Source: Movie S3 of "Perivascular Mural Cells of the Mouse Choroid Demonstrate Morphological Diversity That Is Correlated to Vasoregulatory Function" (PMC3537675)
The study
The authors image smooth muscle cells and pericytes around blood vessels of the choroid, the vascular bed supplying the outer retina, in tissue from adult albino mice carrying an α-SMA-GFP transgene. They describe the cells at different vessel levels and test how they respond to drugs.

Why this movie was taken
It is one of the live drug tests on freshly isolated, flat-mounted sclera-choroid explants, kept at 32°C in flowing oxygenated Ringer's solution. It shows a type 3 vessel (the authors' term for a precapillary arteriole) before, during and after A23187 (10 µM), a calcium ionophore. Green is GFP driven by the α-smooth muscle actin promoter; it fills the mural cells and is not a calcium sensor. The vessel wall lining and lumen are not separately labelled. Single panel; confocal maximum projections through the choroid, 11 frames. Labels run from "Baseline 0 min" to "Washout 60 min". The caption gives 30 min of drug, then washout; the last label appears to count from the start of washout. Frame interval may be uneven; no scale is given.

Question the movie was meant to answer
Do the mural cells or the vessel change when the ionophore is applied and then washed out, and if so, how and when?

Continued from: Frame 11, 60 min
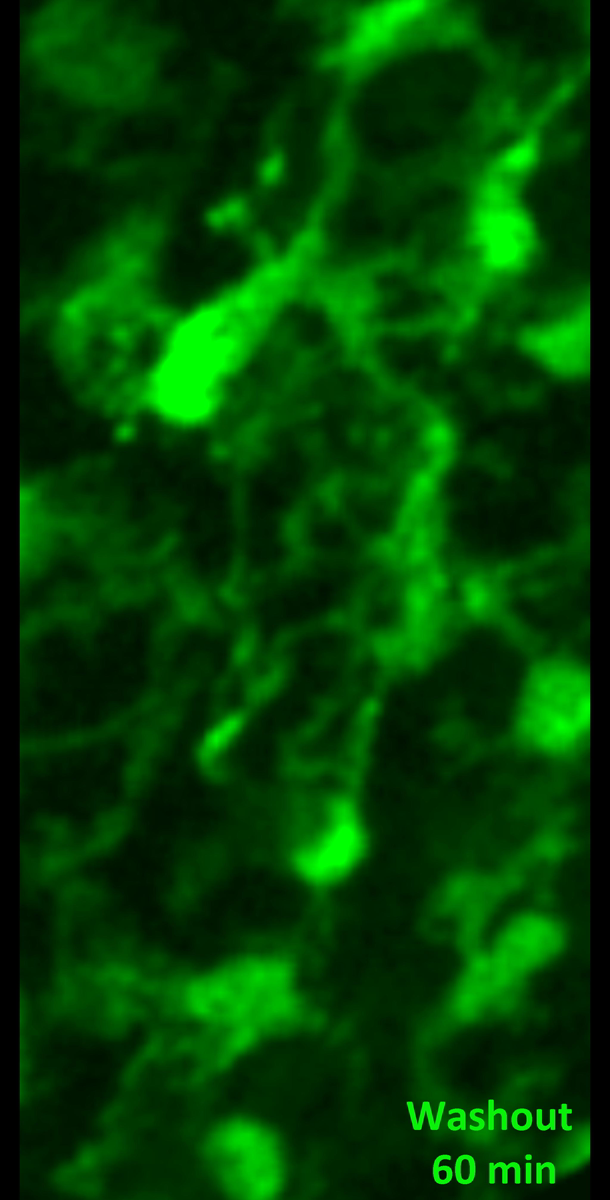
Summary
Mural cells wrap this precapillary arteriole as a loose network of somata and branching processes. In mural cells generally, raised calcium activates myosin, and the resulting actomyosin tension narrows the vessel. A23187 bypasses receptors to raise calcium, but the GFP here reports only cell shape.

From baseline through 30 minutes of drug, cell spacing along the vessel changed by less than half a percent. The one clear change in that time was in the round soma, which began to lose GFP on the side facing the forked cell. The network then drew together along the vessel by almost 3% between the last drug frame and the first washout frame, and by nearly 6% in all by 20 minutes of washout, with only about 1% across it. The round soma and cells beyond it moved toward the nearly stationary forked cell, and the long segment became crooked, lumpy and slightly shorter. After that it crept on by only about 1% to 60 minutes and did not reverse. The round soma meanwhile went from filled to a crescent at its base and lost about 40% of its signal. Myosin tension or tissue settling could explain the convergence.

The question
The movie answers this partly. The mural cells do change, but weakly and late. The 5-, 15- and 30-minute drug frames show no contraction of the network; the 30-minute frame shows only the round soma's one-sided dimming and a slight sideways shift of the long segment. The clearest movement appears at 0 minutes of washout, continues at 10 and 20 minutes, and persists without recovery to 60. Its largest step falls at the change of solution, so timing alone cannot assign it to the ionophore: delayed contraction, slow drug removal, injury, bath disturbance and explant settling all remain possible, and there is no vehicle control. In the study's endothelin-1 and BAPTA movies, the tissue field changed length by no more than about 1%, so ordinary settling of this size is not routine, though those are other explants and larger vessels. The vessel's own response is unanswered because the lumen and lining are unlabelled. Strong, rapid shortening of these cells, lasting to a sampled time, is excluded; brief contractions between frames are not. By contrast, the larger arterioles in the endothelin-1 movie were already narrower at 5 minutes.

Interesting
1. Cells beside the long segment and beyond the round soma shift with the network, and the tissue shortens mostly along one direction. Through 20 minutes of washout the shortening was strongest around the long segment. A uniform tilt would need about twenty degrees and would not be concentrated there. It could be driven by contractile cells or by passive recoil. I am confident of the movement, not its cause. Vehicle controls, myosin inhibition and fixed landmarks in the sclera, followed in full z-stacks, would separate these.

2. GFP disappears from one side of the round soma, beginning before washout, while neighbouring somata stay filled. The rest of the cell does not brighten to match, so the GFP is not simply displaced: blebbing, leakage or early injury could remove it, or the cell could have rolled out of depth. I am fairly sure the change exceeds field-wide focus drift and bleaching, and unsure of its meaning. Membrane and viability dyes with z-stacks would test it.

3. The long segment becomes lumpier, dimmer at its lower end but brighter at its upper end, while the forked soma keeps its shape. Opposite changes at its two ends argue against bleaching. It could be local contraction, passive buckling, process damage or uneven depth. My confidence is low to moderate. Calcium imaging with lumen and membrane labels would show whether calcium rises there first and the wall narrows.

